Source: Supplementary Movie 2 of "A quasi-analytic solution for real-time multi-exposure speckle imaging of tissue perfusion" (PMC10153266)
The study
The authors develop a fast calculation (REMI, or sREMI with one parameter spatially smoothed) that turns laser speckle images taken at several exposure times into maps of blood flow, and test it on simulated data and in an anaesthetised mouse.

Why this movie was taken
It is an in vivo test on the brain surface. After Rose-Bengal, a green laser (spot about 500 µm wide, 2 mW) is aimed at one surface arteriole to induce clotting; the same animal had an earlier 60 s exposure at 1 mW. A green square marks when and where the laser is on. There is no fluorescent label. Large left panel: correlation time (shorter means faster flow). Right, top to bottom: normalization parameter β (spatially smoothed); dynamic scattering fraction ρ (share of light scattered by moving scatterers); scattering model (0, ordered motion, as in larger vessels; 1, unordered, as in parenchyma). Frames are 3-point moving averages. The printed clock runs from 1.9 to 138.4 s, about 0.7 s per frame. No scale bar.

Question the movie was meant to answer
Do the four maps change during and after laser illumination, and if so where and when?

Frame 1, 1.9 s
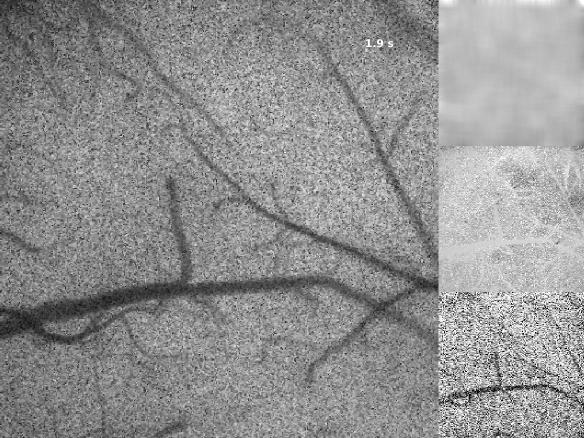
The mouse cortex is fed by surface (pial) arterioles, which branch and dive into the tissue, and drained by surface veins. Between them lies a capillary bed too fine to resolve here. Moving red cells blur the laser speckle, so flow itself makes the contrast: vessels with fast flow have short correlation times and appear dark against slower parenchyma.

The experiment will probe how this network responds when one arteriole is injured. In other work, green light excites circulating Rose Bengal to produce singlet oxygen, which damages endothelium and activates platelets (PMC6382883) until the lumen narrows or closes.

For now the laser is off and the network is perfused. The widest trunk, its side branches and the thinner oblique vessels all carry fast flow without a break. Some branches end abruptly, probably where they plunge into cortex. Ordered motion fits best in the trunk and its upright branch, as expected for red cells streaming together, while the parenchyma is mostly noisy and closer to unordered. β is nearly uniform, as expected of a mainly optical term. The dynamic fraction is high along the trunk and lower in a few patches, which may be more static tissue. One of them, beside the fork of the straight oblique vessel, lies where the dynamic fraction fell during the earlier 1 mW exposure of this field and had only partly recovered by the end of that recording, so residual injury is a fair reading there.

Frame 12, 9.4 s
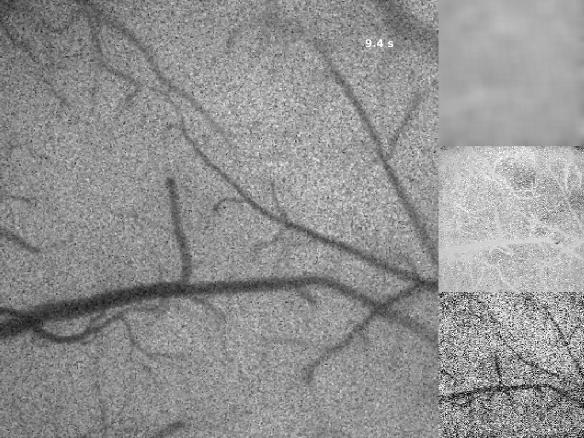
The network stays in its unperturbed state: the laser is still off, and the trunk, its upright branch and the oblique vessels keep the same paths and roughly the same calibre, with no break in flow. This steady perfusion is the reference against which any clot will be judged.

What changes is how clearly the small vessels stand out. Fine side branches separate better from parenchyma, and the thinner oblique vessels now show ordered motion too, so the earlier impression that it was confined to the trunk and upright branch was partly noise. Red cells probably stream in file through these as well. Small vessels also stand out with a higher dynamic fraction, while the low patches stay in place, so neither static tissue nor residual injury is changing visibly.

Because the gain is field-wide and β also evens out, less noise or tissue movement is likelier than faster flow, though a mild shared rise in flow cannot be excluded.

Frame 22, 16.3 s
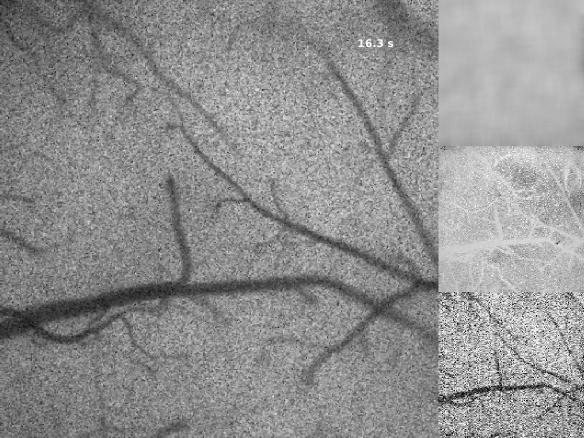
The cortical network remains perfused, with the laser still off. The trunk, its upright branch and the oblique vessels keep the same course and similar calibre, and flow continues through the crossing near the trunk's far end. Neither a narrowing nor a lasting loss of flow appears, so any damage from the earlier exposure is not visibly progressing here.

The dynamic fraction picks out more fine, winding branches from about 13 s, some bordering the low patch above the trunk. That patch persists, so it is not a passing dip in flow. It has no clear match in the earlier 1 mW recording of this field, however, so it may be a later change in the tissue or its covering rather than a permanent feature.

By 16.3 s the parenchyma fits unordered motion more uniformly, while the vessels remain ordered. β rises at the same time and vessel paths do not change, so a shift in the fit or in tissue movement is likelier than a change in how capillary red cells move. These field-wide drifts precede illumination; a laser effect must be more local or more lasting to stand out.

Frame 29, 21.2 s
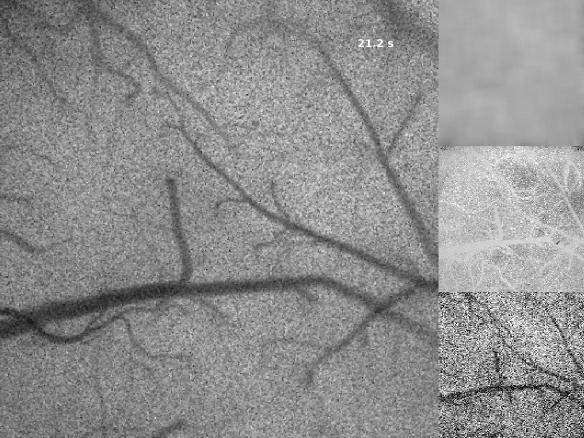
The network is still perfused with the laser off. The trunk, its upright branch, the oblique vessels and the crossing near the trunk's far end keep their courses and calibre without a break, so no clot is forming or spreading from the earlier exposure.

What shifts is field-wide. From about 18 s, β falls slightly and the parenchyma fit moves from clearly unordered toward a mixed state, while the vessels stay ordered. Capillary red cells are unlikely to change how they move across the whole cortex within three seconds while no vessel changes. A small change in tissue motion or optics, shared among the fitted terms, is likelier.

The trunk looks slightly less dark, but so do other vessels, so I would not call it slowing. The low dynamic-fraction patch above the trunk persists unchanged, so whatever made it is stable at rest.

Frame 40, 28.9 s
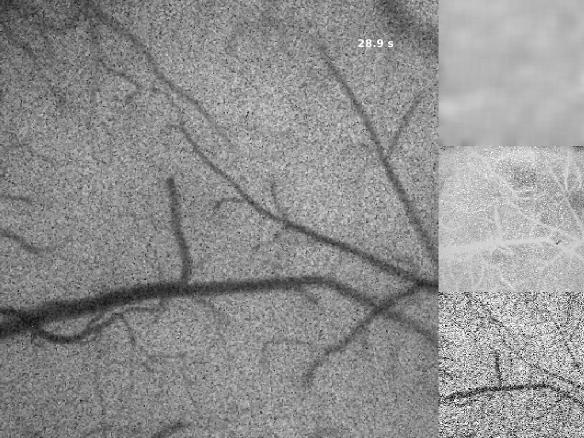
The cortical network remains perfused and uninjured, with the laser still off. The trunk, its upright branch and the oblique vessels carry uninterrupted flow along the same courses, without visible narrowing. A tiny low dynamic-fraction spot in the wedge just before the trunk's far crossing stays put while flow continues on either side, so it is probably static tissue rather than a clot.

The shared drift reverses again. The parenchyma fits mixed motion until about 26 s, then by 28.9 s returns toward unordered as β rises, much as at 16.3 s. The trunk and upright branch stay ordered, but the thinner oblique vessels blend more into the parenchyma, and some fine surface branches fade. Red cells there have probably not stopped streaming; the fit simply separates small vessels less well.

The recurrence supports a field-wide fluctuation in motion or optics over one-way injury. Slow vasomotion, known from other work, could contribute, but no calibre change supports it.

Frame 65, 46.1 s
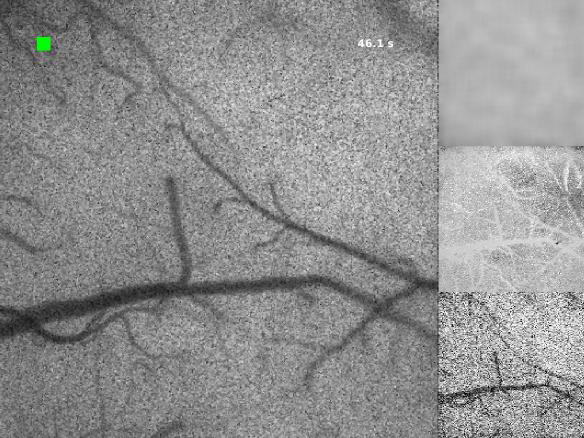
The cortex abruptly loses flow in one surface vessel: the straight oblique one with the Y-shaped branch, which also narrowed below its fork during the earlier 1 mW run and so is almost certainly the targeted arteriole. The laser comes on at 37.4 s. This vessel still carries fast flow at 38.1 s, keeps about half its contrast near 42 s and is lost by about 44.5 s, roughly 7 s after light onset. Its ordered-motion trace, briefly blurred with all the others in a field-wide swing that began before the light, returns by 40 s and then vanishes too.

The vessel fades at near-constant width, and the stretches above and below its fork go within about a second of each other. That fits arrested flow along the whole segment better than visible constriction of it. Fast platelet plugging is likely, perhaps primed by the earlier exposure; spasm out of view could contribute, and no clot is resolved.

Parenchyma near the fork lengthens its correlation time at once, almost to its full extent by 45 s, while its dynamic fraction has only begun to fall. Flow seems to slow first, with scatterers stilled later. The short upper vessel beside the target keeps a high dynamic fraction.

The neighbouring oblique vessel, trunk and far crossing stay perfused, as do vessels near the laser marker, so its position does not show the target.

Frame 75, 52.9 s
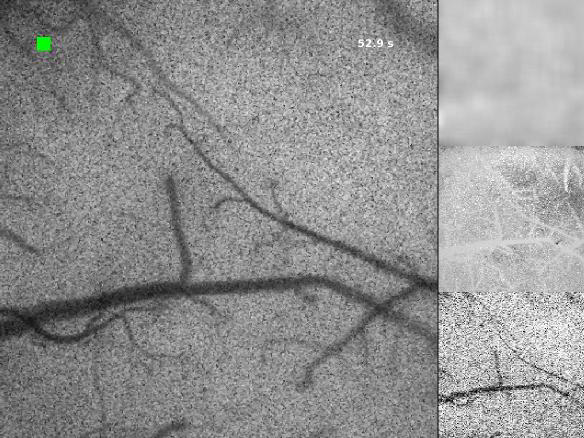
The block in the targeted vessel holds under continued illumination, and its course has reversed contrast: from about 48 s correlation times along it are slightly longer than in the parenchyma beside it. Blood there is therefore probably almost stagnant, slower than the capillary motion around it. Its stretch below the fork still stands out with a high dynamic fraction, so the lumen has not become static scatter; stalled red cells probably still jostle without travelling.

The collapse is over, but its consequence in the tissue is growing. The dynamic-fraction deficit begins as a small spot by the fork near 44 s and widens many-fold by 52.9 s. Capillaries that have lost their feed would still in this way. The laser spot, about 500 µm wide, could also be clotting them directly, as over-long illumination did in other work (PMC6992450).

The trunk, upright branch and far crossing remain perfused. The neighbouring oblique vessel keeps its calibre and contrast. In the earlier 1 mW run, whose view reaches further, it and the target join one stem, so it is probably a sister arteriole. By 52.9 s β rises and parenchyma shifts toward unordered motion, repeating the earlier field-wide fluctuation.

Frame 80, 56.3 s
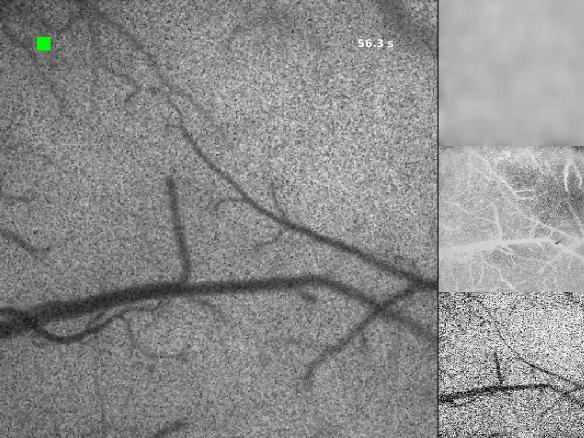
The block holds: the straight oblique vessel shows no returning flow or ordered-motion trace while illumination continues, so the targeted arteriole has neither reopened nor visibly recruited fast collateral flow. In its former territory parenchyma still has long correlation times, and the low dynamic-fraction region goes on deepening and spreading, covering nearly twice the area by about 57 s that it did at 53 s. The short upper vessel beside it still stands out with a high dynamic fraction, so some scatterers there probably still move, though slowly.

The flow arrest itself does not spread to other surface vessels; it is the tissue deficit that grows. The neighbouring oblique vessel stays continuous, and its side branch toward the trunk is traceable by about 55 s.

Across the field, β falls, fine branches gain dynamic-fraction contrast, and the vessels near the far crossing look more ordered again. A faint strand alongside the neighbouring vessel fades meanwhile. This is probably the recurring shared fluctuation in tissue motion or optics; the growing deficit remains after allowing for the same swing in undamaged cortex.

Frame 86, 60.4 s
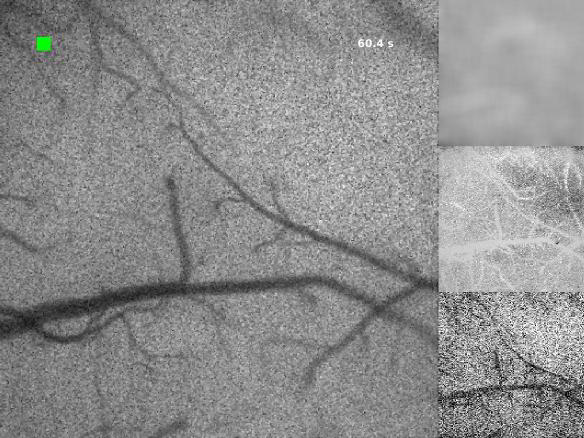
The targeted arteriole stays blocked while the laser is on: the straight oblique vessel regains neither fast flow nor ordered motion, so the occlusion shows no sign of giving way. Its former territory still has long correlation times and a low dynamic fraction, as expected if collaterals are not restoring normal capillary flow.

From about 58 s, the perfused cortex shifts toward mixed or ordered motion as β dips slightly. Parenchyma in the blocked territory follows less and stays closer to unordered by 60.4 s. Slow, undirected motion probably dominates there once directed supply is lost, although a poorly constrained fit where few scatterers move could give the same contrast.

The neighbouring oblique vessel, trunk and far crossing remain perfused. Several fine side branches stand out better, and the faint strand beside the neighbouring vessel is traceable again, so its earlier fading was not a lasting closure. Because this gain is widespread and repeats earlier fluctuations, it is weak evidence for blood being rerouted.

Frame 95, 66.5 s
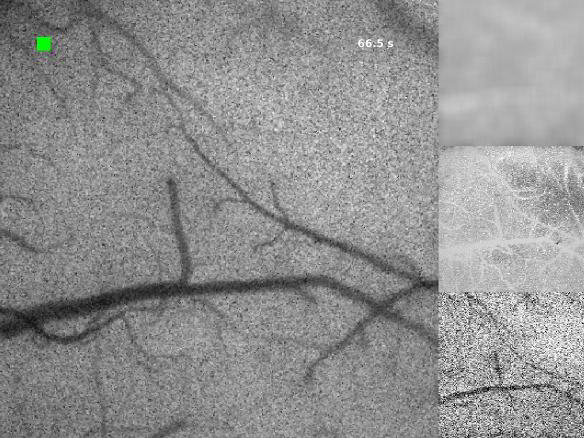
The occlusion persists under continued illumination: the straight oblique vessel shows neither fast flow nor ordered motion, and its territory keeps long correlation times and a low dynamic fraction. By 66.5 s that fraction looks slightly less depressed, with fine branches crossing the region, and the tissue by the upper vessel darkens faintly. Slow collateral or residual flow is possible, but the dynamic fraction also rises far away, so this is not evidence of reperfusion.

The neighbouring oblique vessel stays continuous, with unchanged calibre and contrast in correlation time, yet its ordered-motion trace weakens from about 64 s and is faint by 66.5 s, while the trunk and upright branch stay ordered. Parenchyma shifts toward unordered motion at the same time, and this vessel's signature faded similarly before illumination, so the shared swing in the fit explains the loss better than slowing.

β brightens along the trunk around 61–65 s, then evens out. A stationary optical term should not follow a vessel, so the fit probably trades some flow or motion signal into β there.

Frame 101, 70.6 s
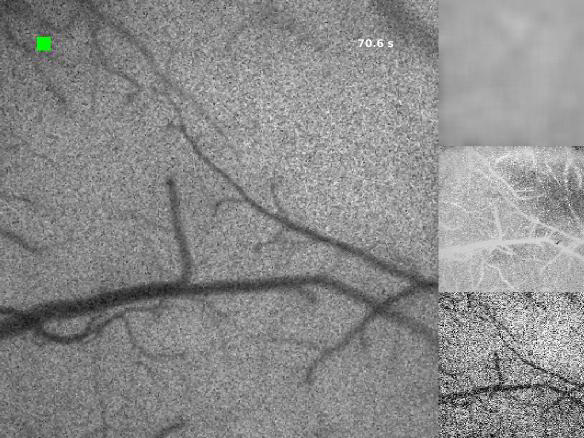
The targeted arteriole stays blocked under continued illumination: the straight oblique vessel regains neither fast flow nor ordered motion. In its territory the dynamic fraction, which looked slightly less depressed at 66.5 s, falls by 70.6 s to its lowest so far, and the deficit reaches further toward the neighbouring vessel. The brief rise was therefore not the start of reperfusion. The short upper vessel beside the target is now losing its high dynamic fraction too, so scatterers that still moved there after the collapse are probably coming to rest.

The neighbouring oblique vessel recovers its ordered-motion trace gradually from about 68 s, and it is nearly continuous by 70.6 s. Its red cells probably streamed throughout, because its fast-flow trace never broke.

Over the same seconds the β band along the trunk fades and perfused parenchyma moves toward mixed motion, while the blocked territory stays closer to unordered. The shared recovery fits the recurring fluctuation in tissue motion or optics, and the lasting regional difference fits lost supply.

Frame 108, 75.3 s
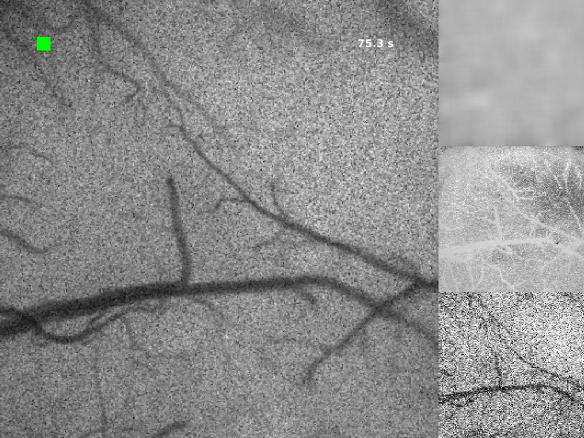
The occlusion holds under continued illumination: the straight oblique vessel regains neither fast flow nor ordered motion, and its territory keeps long correlation times and the clearest unordered signature. The trunk, upright branch, neighbouring oblique vessel and far crossing all stay perfused without a break, so the injury remains confined.

The shared fluctuation turns again. From about 73 s, perfused parenchyma drifts back toward unordered motion, β rises slightly, and the neighbouring vessel's ordered trace thins while its fast flow persists. By 75.3 s the low dynamic-fraction region also softens at its edge, and tissue by the upper vessel darkens faintly, much as at 66.5 s. Because both appear again in the same phase of the fluctuation, I read them as part of it rather than as collateral flow arriving.

The swings are irregular, returning every 5 to 15 s or so, with β and the model fit rising and falling almost in lockstep. Pial vessels of rats show flow oscillations at 0.052–0.150 Hz, about one every 7–19 s (PMC5622169), so vasomotion could contribute, but vessel calibre does not visibly follow. Coupling between the two fitted terms, driven by small tissue movements or breathing sampled too slowly, is at least as likely.

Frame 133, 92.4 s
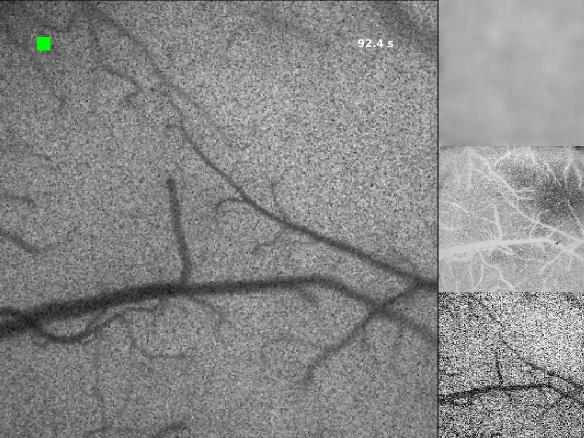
The block holds through a further 17 s of illumination: the straight oblique vessel regains neither fast flow nor ordered motion, and its course still has slightly longer correlation times than the tissue beside it, as expected of a nearly stagnant column. The trunk, upright branch, neighbouring oblique vessel and far crossing keep flowing.

Meanwhile the tissue deficit deepens. Beneath the shared swings, the dynamic fraction near the fork drops about half as much again between 78 and 92 s, and the low region becomes a broad, rounded core, while fine branches at its upper margin stay high. In another stroke model the ischaemic core also gained static scattering (PMC7673709). The rounded shape could reflect starved capillaries, capillaries clotted directly within the light spot, or both; this map cannot separate them.

A faint curved vessel leading to the target's far end remains traceable in correlation time. It was there before illumination with similar contrast, so it is not a newly opened collateral, but it has kept its flow and could supply the margin.

The parenchyma fit still swings: unordered near 84 s, more mixed near 87 s, then partly back. A thin border returns at the field edge by about 81 s, having come and gone between about 46 and 59 s, probably as images are realigned after slow tissue shift.

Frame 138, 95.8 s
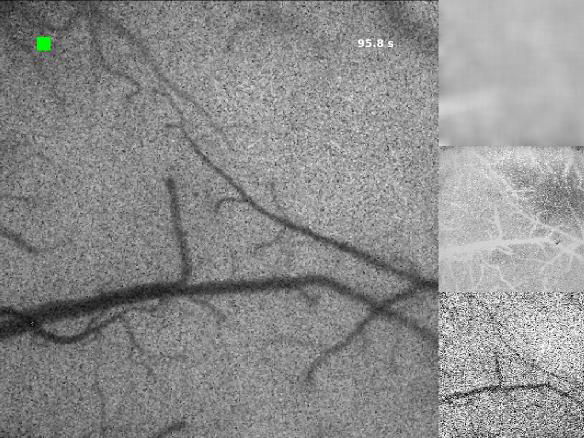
The block in the targeted arteriole holds under continued illumination: the straight oblique vessel regains neither fast flow nor ordered motion, and its territory keeps long correlation times. The trunk, upright branch, neighbouring oblique vessel and far crossing still carry unbroken flow, so the injury remains confined.

The low dynamic-fraction core, deepest so far at 92.4 s, becomes paler and less sharply bounded by 95.8 s. I do not read this as reperfusion, because the dynamic fraction rises across the field and no feeding vessel opens. Over the same seconds parenchyma moves toward unordered motion, the neighbouring vessel's ordered trace thins although its fast flow persists, and β brightens along part of the trunk from about 94.4 s, as it did around 61–65 s.

The field-edge border disappears between about 93 and 94.4 s, close to the change in β. It has switched before, near 46, 59 and 80 s, at different phases of the swings, and many swings passed without any switch. The coincidence is therefore weak evidence that tissue displacement drives them, and vasomotion is not excluded.

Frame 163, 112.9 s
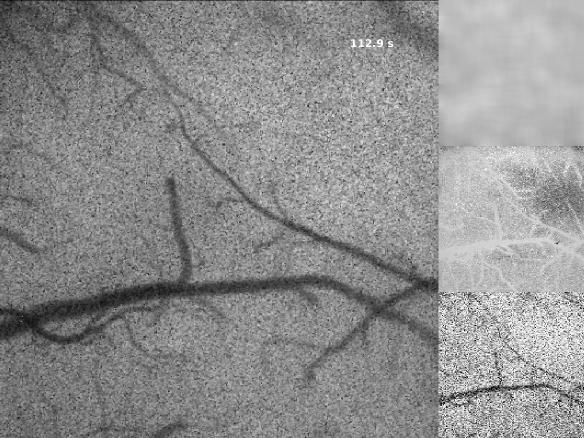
The occlusion now sustains itself. The laser goes off between 96.6 and 97.4 s, about 60 s after it came on, yet by 112.9 s the straight oblique vessel has regained neither fast flow nor ordered motion. Its loss is therefore not an effect of the green light on the measurement. A retained platelet plug on damaged endothelium is likely, since in other work such clots can outlast the light, although some reopen spontaneously (PMC6992450); persistent spasm could contribute.

The tissue deficit stops growing at about this point. The underfed territory keeps long correlation times, and its low dynamic-fraction core stays close to the depth and extent it had reached late in illumination, so the paling at 95.8 s was not the start of recovery. The plateau fits damage that no longer advances without light, but also capillaries that had already stilled. The trunk, upright branch, neighbouring oblique vessel and far crossing stay perfused.

The shared swings continue without the laser: parenchyma moves toward mixed motion near 101 s, then back toward unordered by 110.2 s, when β again brightens along the trunk before fading. Illumination is thus not needed to drive them; tissue movement or vasomotion remains likelier.

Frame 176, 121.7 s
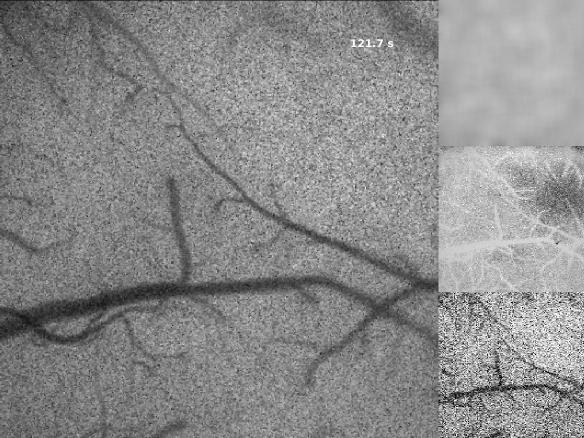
The block persists more than 20 s after the laser went off: the straight oblique vessel regains neither fast flow nor ordered motion, so the clot shows no sign of dissolving or washing away. Its stretch below the fork still shows a higher dynamic fraction than the core around it, so stalled red cells there probably still jostle in place. The trunk, upright branch, neighbouring oblique vessel and far crossing stay perfused.

The underfed territory resolves into a core and a margin. The low dynamic-fraction core is distinct from about 115 to 121.7 s, with fine high-fraction branches reaching into its edge. The faint curved vessel leading to the target's far end remains traceable, much as before illumination. Scatterers probably still move in these marginal vessels, perhaps fed from that side, but the core is not rescued.

Parenchyma shifts toward mixed motion by 117 s, back toward unordered at 119–120.4 s, then toward mixed again at 121.7 s. The core persists through this quick swing, supporting a real perfusion deficit rather than a change in the fit.

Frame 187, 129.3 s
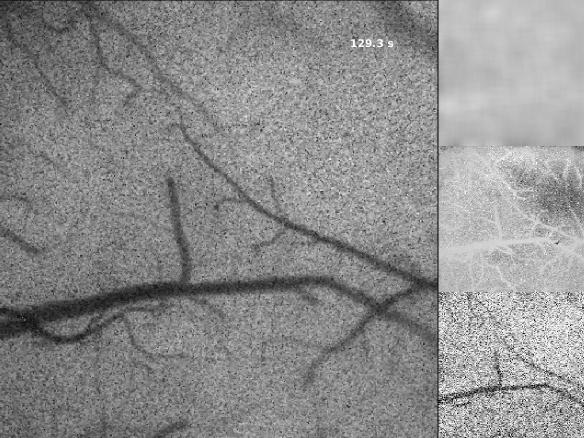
The targeted arteriole stays blocked more than 30 s after the laser went off: the straight oblique vessel regains neither fast flow nor ordered motion, so the plug probably remains in place. The trunk, upright branch, neighbouring oblique vessel and far crossing still carry unbroken flow.

The underfed core keeps its low dynamic fraction through 127.9 s and is about as deep near 123 s as at any time. While perfused parenchyma fits mixed motion around 124.5–126.5 s, the blocked territory stays closer to unordered, again suggesting that directed supply is missing there. By 129.3 s the core is paler, but the dynamic fraction rises elsewhere too, parenchyma swings toward unordered and the neighbouring vessel's ordered trace thins while its flow persists. This repeats the 95.8 s pattern and is not convincing reperfusion.

The field-edge border reappears by 126.5 s, before β brightens clearly along the trunk. Having now switched at several different phases of the swings, it tells us that the tissue drifts slowly, not that this drift drives them.

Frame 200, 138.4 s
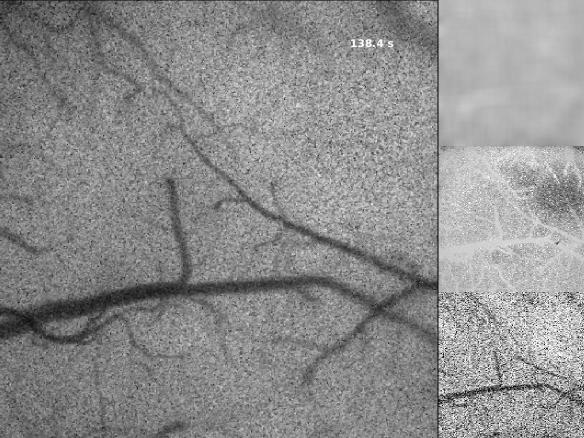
The occlusion lasts to the end of the movie, about 40 s after the laser went off: the straight oblique vessel never regains fast flow or ordered motion. Its course still has slightly longer correlation times than the tissue beside it, so its blood probably remains almost stagnant. The plug has probably stayed in place, with spasm a possible contributor. The trunk, upright branch, neighbouring oblique vessel and far crossing keep flowing, so the injury remains focal.

The underfed core keeps a distinctly low dynamic fraction to 138.4 s. It is somewhat shallower than at its deepest near 123 s, but no more than it has varied since the light went off, so I would not call it recovery. Fine branches still reach into its edge, and the faint curved vessel at the target's far end remains traceable, as before illumination, so marginal supply from that side is possible. As perfused parenchyma moves toward mixed motion from about 133 s, the core's territory stays unordered, most clearly at 138.4 s.

β evens out by about 135 s although the field-edge border remains, which again separates the two. Only the other three maps show a clear lasting, local change.

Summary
Surface arterioles feed the mouse cortex through capillaries and surface veins drain it; red-cell motion supplies the contrast. Before the laser comes on at 37.4 s the network is perfused, with only reversible, field-wide fluctuations in the fits. The straight oblique vessel with the Y-shaped branch, almost certainly the targeted arteriole, then loses its fast flow by about 44.5 s, fading at near-constant width. From about 48 s its course has slightly longer correlation times than the tissue beside it, so its blood is probably almost stagnant. In other work, excited Rose Bengal injures endothelium and activates platelets (PMC6382883); a plug is likely here, possibly with spasm, though no clot is resolved. The tissue responds in two steps: correlation time lengthens with the collapse, while the dynamic fraction falls progressively and over a widening area during illumination, then levels off. The trunk, its upright branch, the neighbouring oblique vessel and the far crossing stay perfused. The laser goes off between 96.6 and 97.4 s, yet the block holds to 138.4 s, so it no longer needs light.

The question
Three maps show a clear lasting, local change; β does not. Correlation time changes first: the targeted vessel's trace falls to about half near 42 s, is gone by about 44.5 s and never returns, and the tissue near its fork lengthens almost fully by 45 s. Dynamic fraction follows: a small spot by the fork near 44 s becomes a broad core by 92 s and persists. The vessel's own stretch below the fork keeps a high dynamic fraction throughout, so stalled red cells there probably still jostle. The scattering model loses the vessel's ordered trace by 45 s and the territory stays closer to unordered, but noise and field-wide swings make this weaker. β only fluctuates, almost in lockstep with the model fit and sometimes along the trunk. The movie answers where and when clearly for the first two maps and partly for the others. One run, without a dye-free control, cannot prove the mechanism; in the 1 mW run of the same field the target narrowed but kept flowing, which fits a dose effect but also accumulated injury.

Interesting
First, the low dynamic-fraction patch beside the target's fork, present at 1.9 s, lies where the 1 mW exposure lowered it, so residual injury may have primed the rapid closure. The patch above the trunk has no clear match in that run and hardly changes here, so it is probably not part of this lesion. Confidence is moderate; mapping continuously between exposures would test it.

Second, the deficit grows for tens of seconds after flow stops, as a rounded core around the fork, with fine high-fraction branches at its edge. Starved capillaries may still gradually, or the light spot, about 500 µm wide, may clot them directly, as long illumination did in other work (PMC6992450). That the 1 mW run produced a smaller deficit at the fork while the target still flowed favours some direct effect. The growth is secure, the cause is not; illuminating capillaries beside the arteriole, or imaging labelled plasma with two photons, would separate them.

Third, a faint curved vessel leading to the target's far end keeps its flow throughout. It is visible before illumination, so it is no new collateral, but it may feed the margin. The neighbouring oblique vessel keeps its calibre and joins the same stem as the target in the 1 mW view, so it is probably a sister arteriole. Flow direction and oxygenation would test both.

